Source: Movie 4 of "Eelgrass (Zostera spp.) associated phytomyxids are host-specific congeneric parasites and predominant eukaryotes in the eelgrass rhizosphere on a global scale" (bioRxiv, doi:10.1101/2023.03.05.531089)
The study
The authors collect eelgrass species, examine the phytomyxids (single-celled parasites living inside plant cells) in their roots and shoots by light and electron microscopy, and compare the parasites' rRNA genes. In root hairs, the parasite forms a swelling called a root hair gall, in which biflagellate swimming cells (zoospores) develop.

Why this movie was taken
It is part of the light-microscopy description of the zoospore stage, and is cited for zoospores within a root hair gall. It is a single transmitted-light view, with no panels, printed labels, clock or scale bar; the black strip at the left is the frame edge. No fluorescent marker is evident. Roots in the study were stained with trypan blue or Nile red for microscopy, but whether this one was stained is not stated. Host species (Z. marina or Z. japonica), magnification, frame interval and duration are not given for this movie. Root hair galls in the study average roughly 30 to 36 µm wide.

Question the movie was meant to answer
What do the zoospores inside a root hair gall look like, and how do they behave over time?

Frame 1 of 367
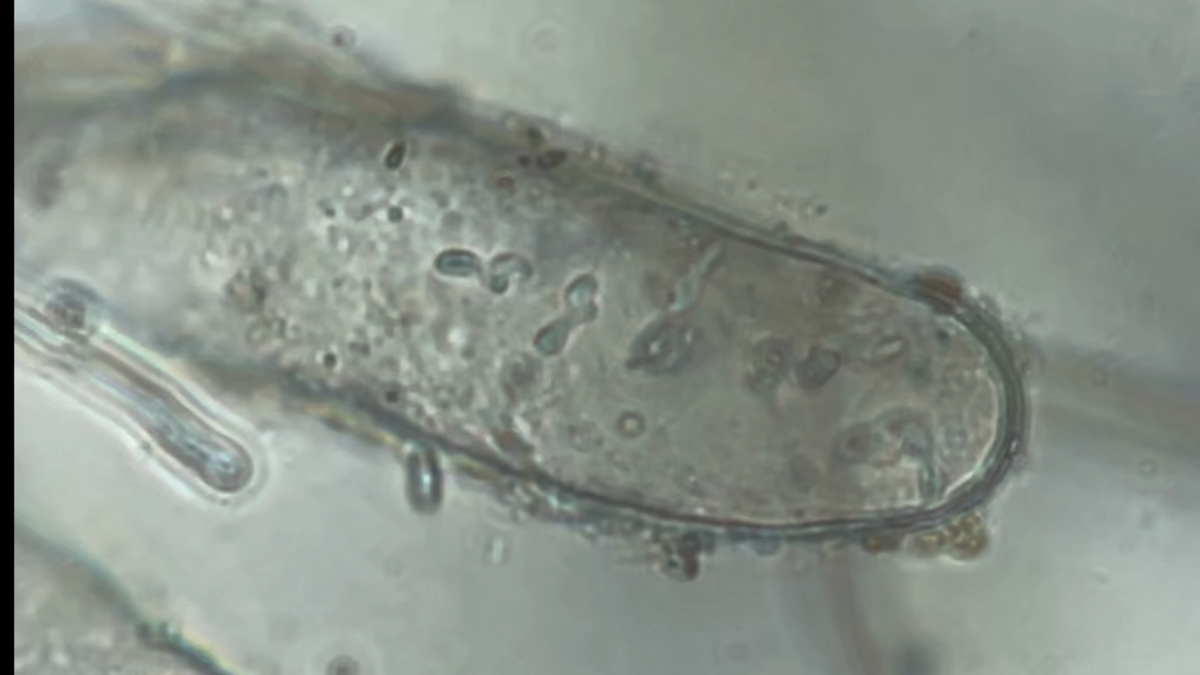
The system is an eelgrass root hair taken over by a phytomyxid, a parasite that lives inside the plant cell. In related phytomyxids, a swimming zoospore settles on the host and injects its contents through the wall; the parasite grows there as a multinucleate plasmodium, then cleaves into zoosporangia whose biflagellate zoospores can carry infection onward. The host wall encloses this brood, and the swollen hair is the gall. The movie asks what the zoospores look like and how they behave before leaving.

Here the gall wall is continuous around the rounded end, with no exit opening evident in this plane. The parasite seems to be past the plasmodial stage at this end, since separate bodies lie in a fairly clear lumen, while granular material, probably leftover host or parasite cytoplasm, fills the part farther back. If the gall is near the study's average width, the compact oval bodies are about 5 µm long, plausible for zoospores. Some sit in pairs or look dumbbell-shaped, and one is drawn out into a long, thin extension, suggesting flexible, naked cells. Overlap or incomplete separation could also explain these shapes. Flagella cannot be identified with confidence, and one frame cannot show whether the cells swim, crawl or drift.

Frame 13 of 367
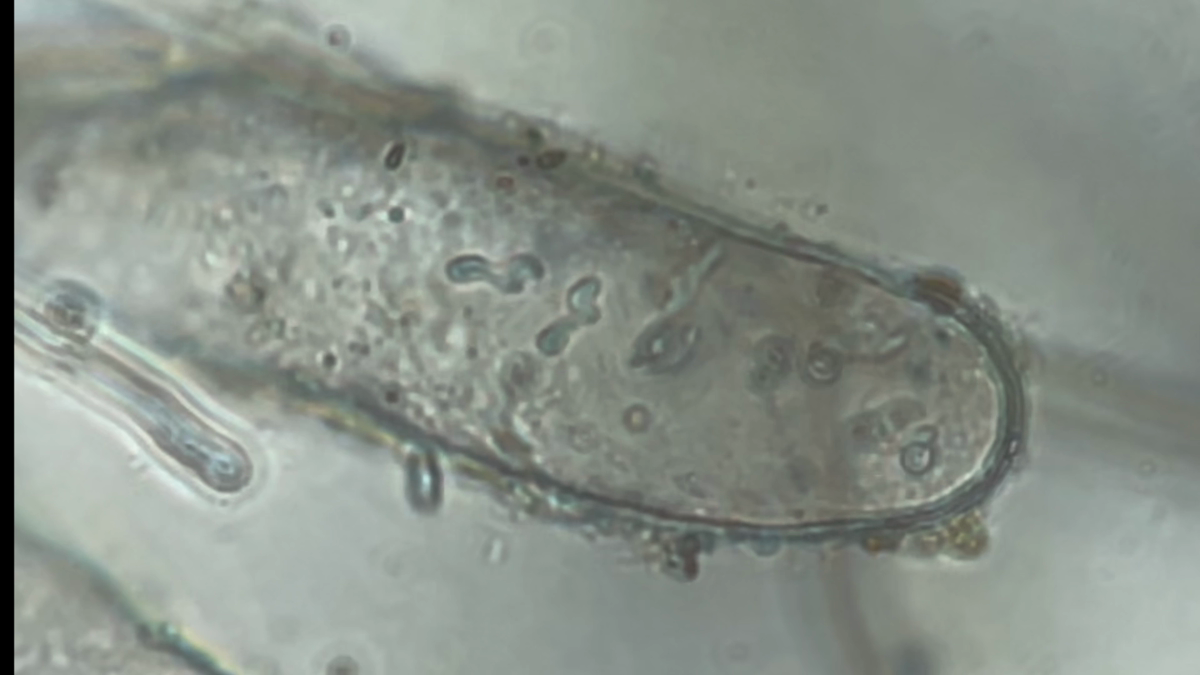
The zoospores or zoospore-like cells near the gall tip are actively changing shape while barely travelling, which favours amoeboid deformation over flagellar swimming. One cell changes from a compact angular body to a rounded one with a long arm reaching toward the tip, and the arm then looks thinner. Beside the end wall, a bent, elongated form gathers into two rounded lobes, then appears as a ring-like body with a small bump.

Without a rigid wall, local actin-driven contraction could push cytoplasm from one lobe to another; that mechanism is inferred, and tilting through focus could add to the apparent change. The arms look too thick to be bare flagella. Farther back, the paired bodies now seem joined by a narrow bridge, so they may be one two-lobed cell, incompletely separated sisters, or two zoospores pairing as in conjugation; the bridge alone does not tell these apart, and fusion is not shown. The neighbour with the long extension hardly changes, and the gall wall stays closed, so activity differs between cells rather than reflecting bulk flow.

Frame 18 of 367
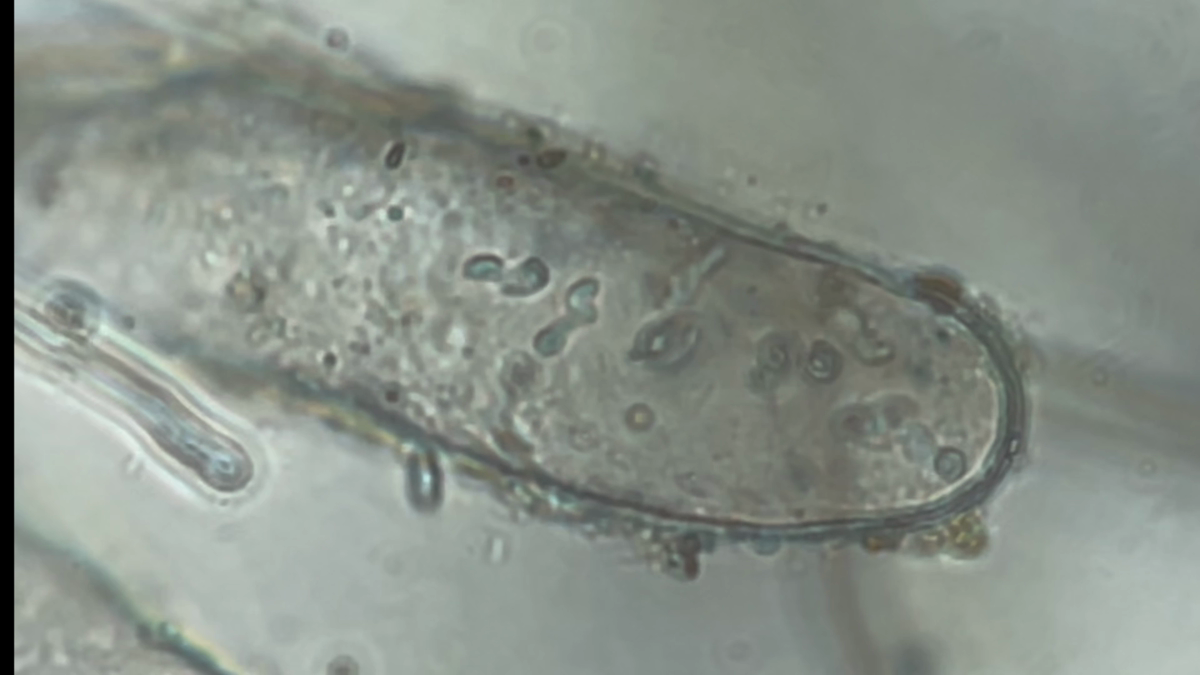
The zoospore-like cells keep deforming, and now part of one also travels. Beside the end wall, the ring-shaped body moves steadily toward the wall by about its own diameter, while its former bump becomes a pale patch trailing behind. One cell is probably stretching between two lobes, one in focus and one out of it, though separation of two overlapping cells would look similar.

Farther back, the bridged pair draws together: the rear lobe shortens and advances, the bridge shortens, and the front lobe becomes fuller. That fits contraction moving cytoplasm forward within one two-lobed cell, although still-attached sisters remain possible.

The long arm I assigned to the rounded cell now looks like a separate hooked body with a pale lobe, while the rounded cell stays in place, so that earlier reading was probably wrong.

The neighbouring dumbbell and the cell with the long extension barely change, which argues against bulk flow. No flagellar beating can be made out.

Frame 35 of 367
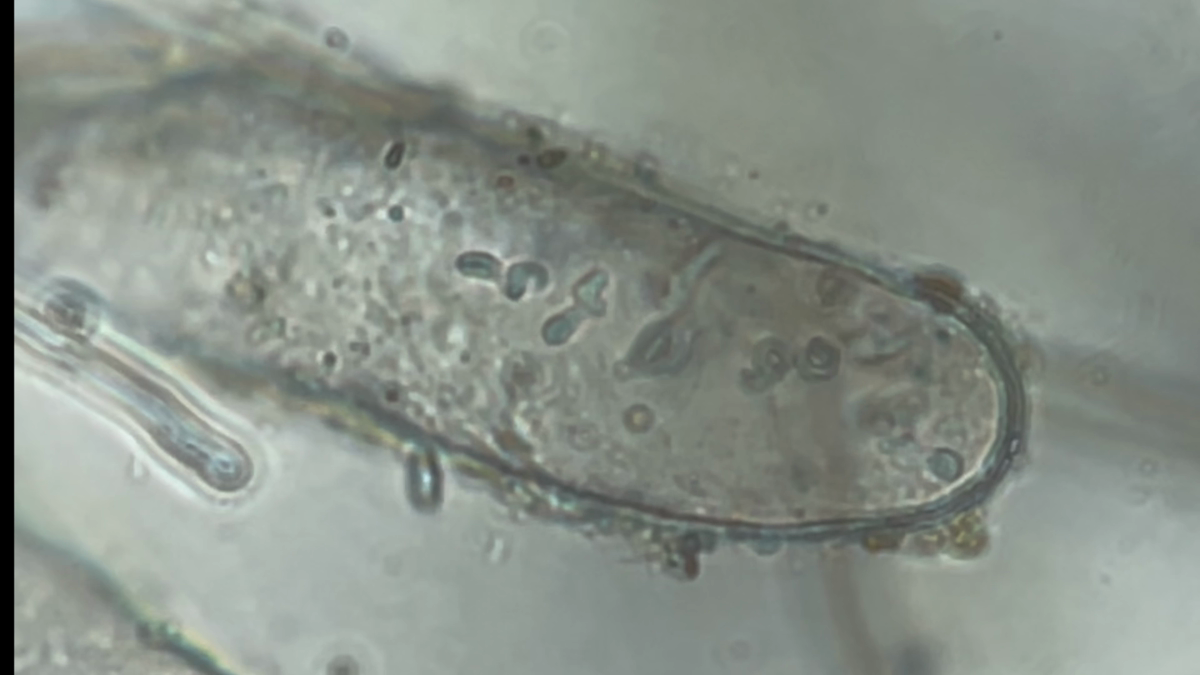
The zoospore-like cells that looked quiet earlier are now deforming too, so the activity comes in bouts and those cells were not inert. The cell with the long extension draws in its pointed rear, briefly rounds up, then pushes the point out again; its body then tapers more smoothly into the extension, and a small knob appears at the rear. Alternating contraction and protrusion of a wall-less cell would explain this, though some rolling through focus may contribute.

The neighbouring dumbbell creeps less than a lobe's width toward the gall tip as its leading lobe becomes angular. In the bridged pair, the front lobe curls into a hook and the rear one lengthens, undoing the earlier shortening, so that was not steady forward transfer of cytoplasm. By the end wall, the ring-shaped body fills out while its pale partner shrinks or leaves focus.

A small round body nearby stays put, again arguing against bulk flow. No flagella are resolved, and no cell leaves the gall.

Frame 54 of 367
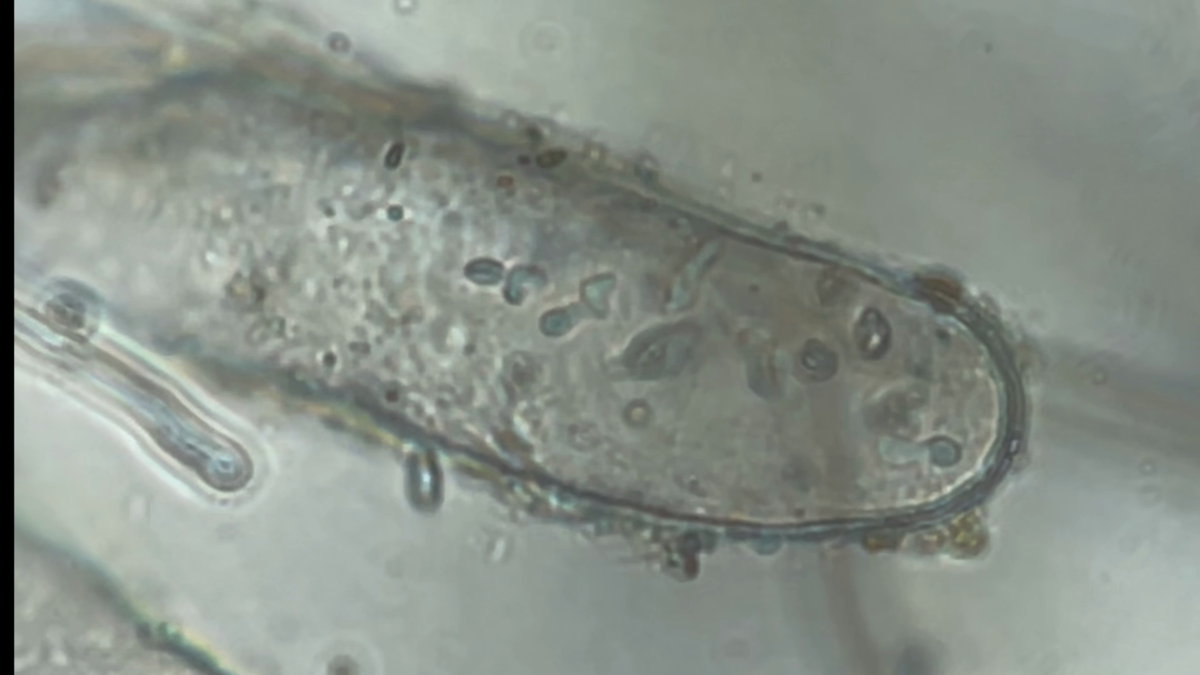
The zoospore-like cells switch quickly between compact and stretched forms while mostly holding their places. Near the gall tip, blurred, elongated material gives way within about three frames to a sharp-edged oval body, which then stays put and becomes more angular. A stretched cell may have rounded up, or a cell may have risen into focus. Beside the rounded cell, its lobed neighbour first gathers into a ring, then abruptly becomes a narrow, upright form; turning on edge could contribute.

By the end wall, the pale lobe reappears and extends from the round body on a neck. Its return in the same place strengthens the reading of one two-lobed cell, probably shifting cytoplasm between lobes, although attached sisters are not excluded.

The cell with the long extension broadens into a leaf shape, and a gap now seems to separate it from the extension, so my earlier assignment of both to one cell is uncertain. The rounded cell barely moves, again unlike bulk flow.

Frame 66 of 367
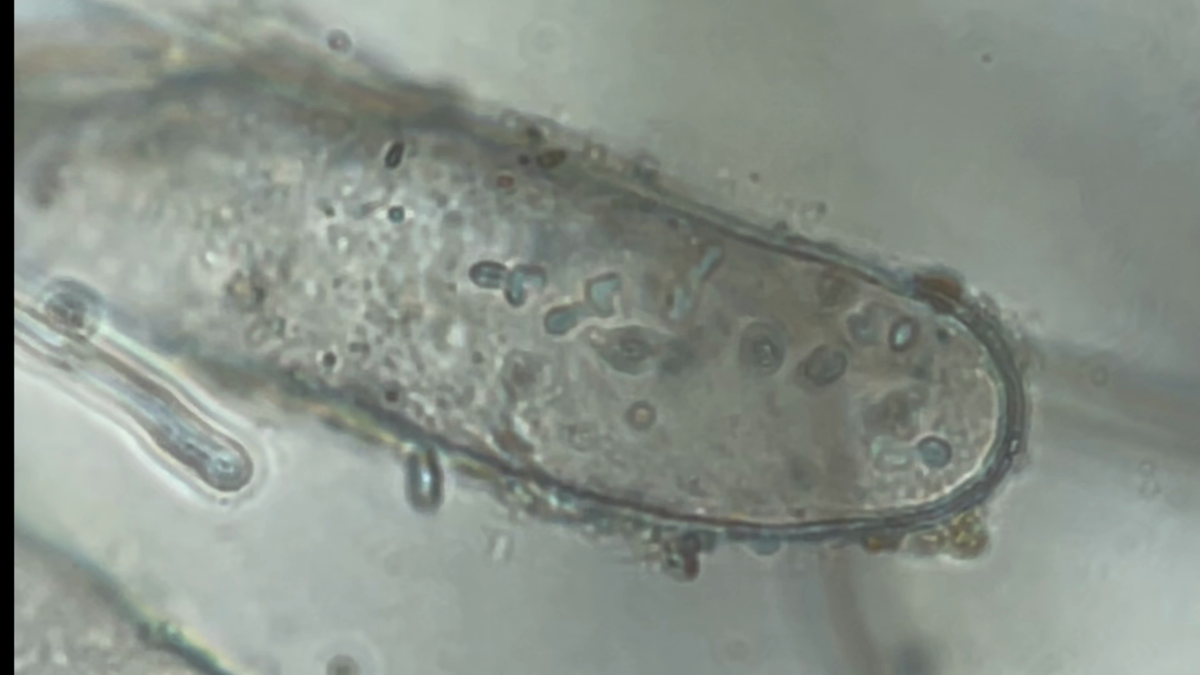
The zoospore-like cells keep remodelling, and the oval one nearest the gall tip now becomes a two-part form. It narrows, bends into an S, bunches up, then resolves into a small, bright oval beside a paler lobe. A flexible cell stretching between lobes at different depths fits this sequence and the two-lobed forms elsewhere. Separation of two overlapping cells, or a late stage of division, could look the same, since any connecting neck is unclear.

The narrow, upright cell reverses its stretch and rounds up around a bright central spot within about four frames, then broadens. The leaf-shaped cell draws in its broad end to become a shorter spindle, keeping its rear knob. The long extension stays behind and pinches midway, further evidence that it is a separate two-lobed body and that my early assignment was wrong.

The neighbouring small round body hardly moves, so these changes look local to each cell. Flagella remain unresolved.

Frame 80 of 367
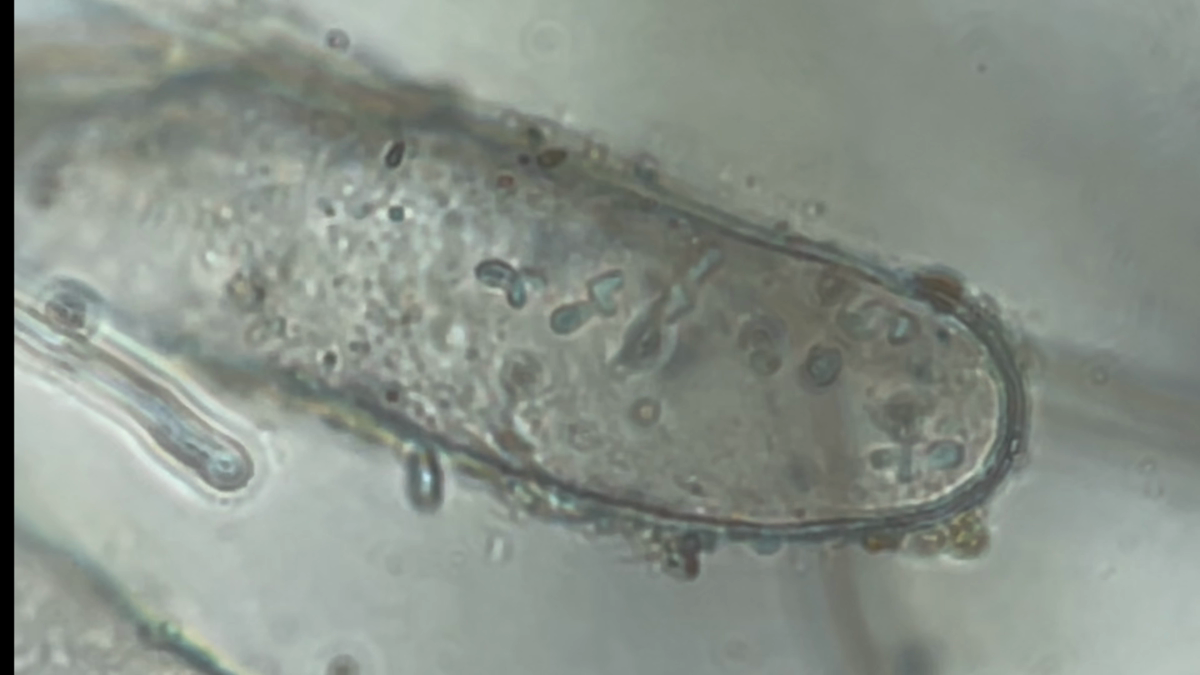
The zoospore-like cells go on stretching and swivelling in place, and the spindle-shaped cell makes the largest move. It first shortens and tilts, then turns diagonally and lengthens until its front end meets the long extension. Local contraction and protrusion could drive this, with some rolling. Because the two now look continuous, my conclusion that the extension is a separate body is less secure: they may be one cell with a thin neck that leaves focus, or two cells touching. Fusion is not shown.

The formerly upright cell changes from a broad oval into two unequal, stacked rings, while its rounded neighbour becomes more circular. By the end wall, the pale lobe's neck fades and a compact, sharper body appears in its place, with a narrow upright form between it and the now oval partner. This could be a two-lobed cell rearranging, separation, or another cell entering focus, so the one-cell reading there is weaker too.

The small round body barely shifts, and no flagella are resolved.

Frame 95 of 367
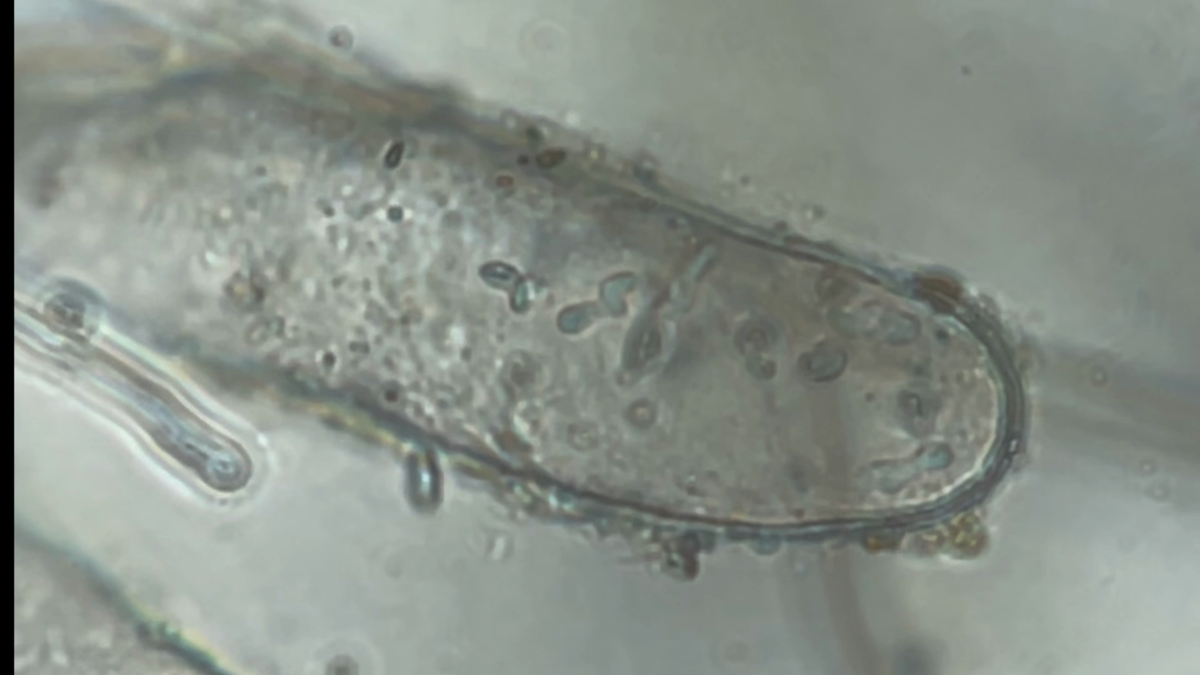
The zoospore-like cells keep remodelling without leaving the gall, and the clearest change is by the end wall. There, the bodies that had looked like three separate parts draw together within about five frames into one continuous, lobed outline. The part nearest the wall then narrows into a tilted dumbbell, while the rear part turns pale and ragged. This rejoining favours one flexible cell whose neck moves in and out of focus, so my doubt about that reading now eases, although cells pressed together would look similar.

The rounded cell stretches again into a broad, tilted oval within a few frames, much as it looked before its last rounding, so its changes are reversible too. Its neighbour's two stacked rings end as a ring with a hooked tail, probably from a shift of cytoplasm. The spindle-shaped cell turns back upright beside the long extension; their connection remains unresolved.

The small round body barely moves, and no flagellar beating is resolved, which again fits local, amoeboid-like activity better than swimming.

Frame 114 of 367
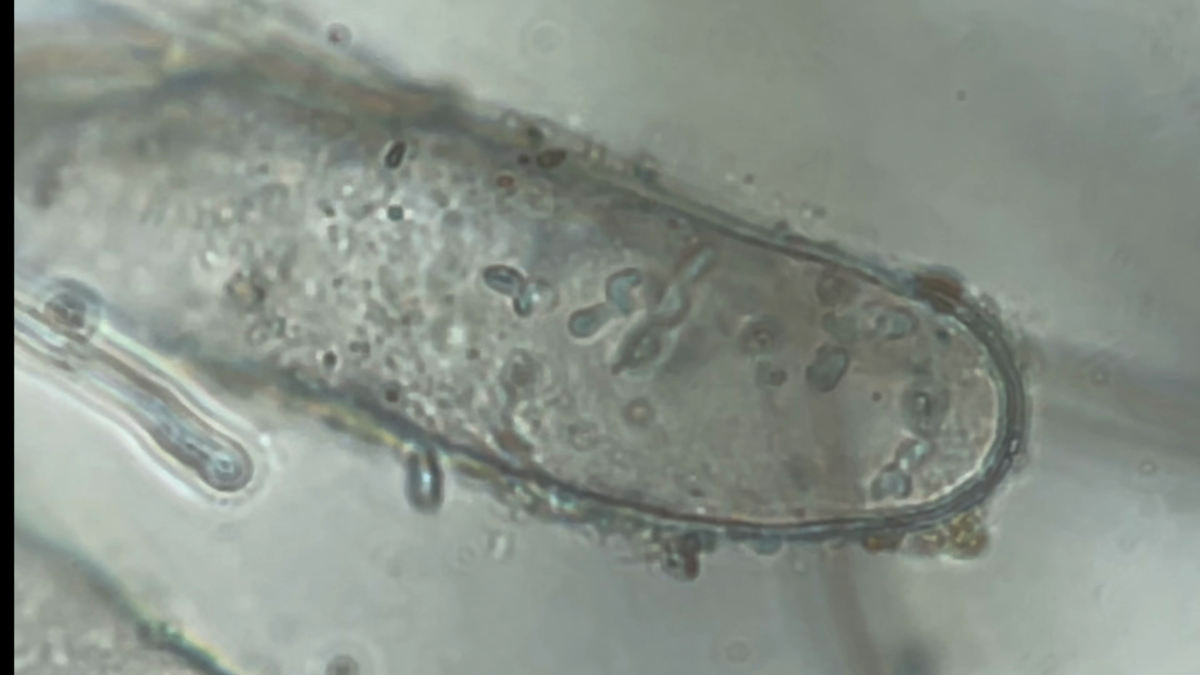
The zoospore-like cells keep shifting their bulk between lobes, most clearly in the two-lobed form by the end wall. It lengthens and its pale rear sharpens; then, within about six frames, that rear draws in and rounds up while the forward part narrows to a crooked neck. Bulk now sits at the opposite end from before, as expected if cytoplasm moves back and forth within one flexible cell, although a change in each lobe's depth could exaggerate the reversal.

The ring with the hooked tail behaves differently: its tail condenses into a small, dark body, linked at first by a thin bridge that then disappears. This could be separation or a neck leaving focus. The adjacent oval swings upright and becomes notched.

The spindle-shaped cell tilts again and meets the long extension through a wavy link, favouring one cell with a flexible neck over two separate bodies, but not excluding contact. The small round body stays put; no flagella or exit are evident.

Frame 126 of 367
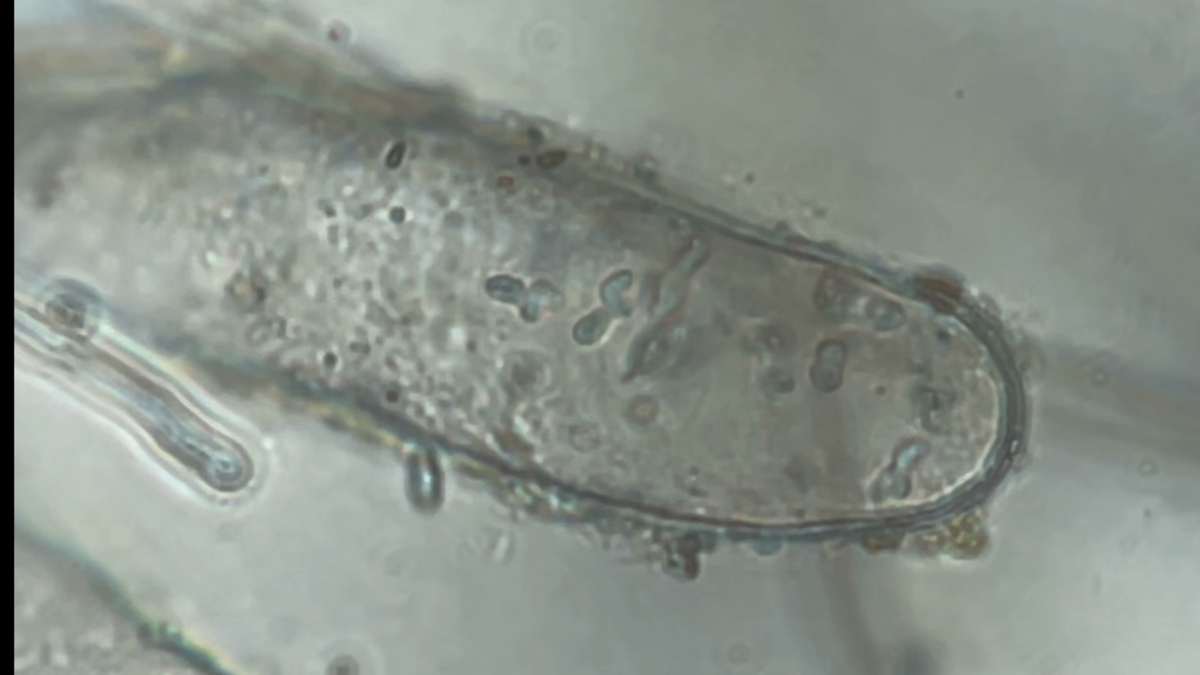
The zoospore-like cells keep remodelling in place, and the formerly rounded cell now takes on the two-lobed shape seen elsewhere. Its notched oval turns upright, lengthens and develops a waist by about frame 122, ending as a figure-eight. Contraction around the middle of a wall-less cell could do this. Early division would look similar, but other cells have made and undone such shapes, so a waist alone is weak evidence for it.

By the end wall, the two-lobed form fills out its narrowed forward part while its rear slims, partly undoing the last shift; this fits cytoplasm moving back and forth. The ring-like body beside it loses its sharp outline and becomes ragged, through deformation or leaving focus.

The neighbouring dumbbell narrows at its neck, and its front lobe becomes a thinner hook. The spindle stays aligned with the long extension through a smoother link, modestly supporting one cell. The small round body holds still; flagella remain unresolved.

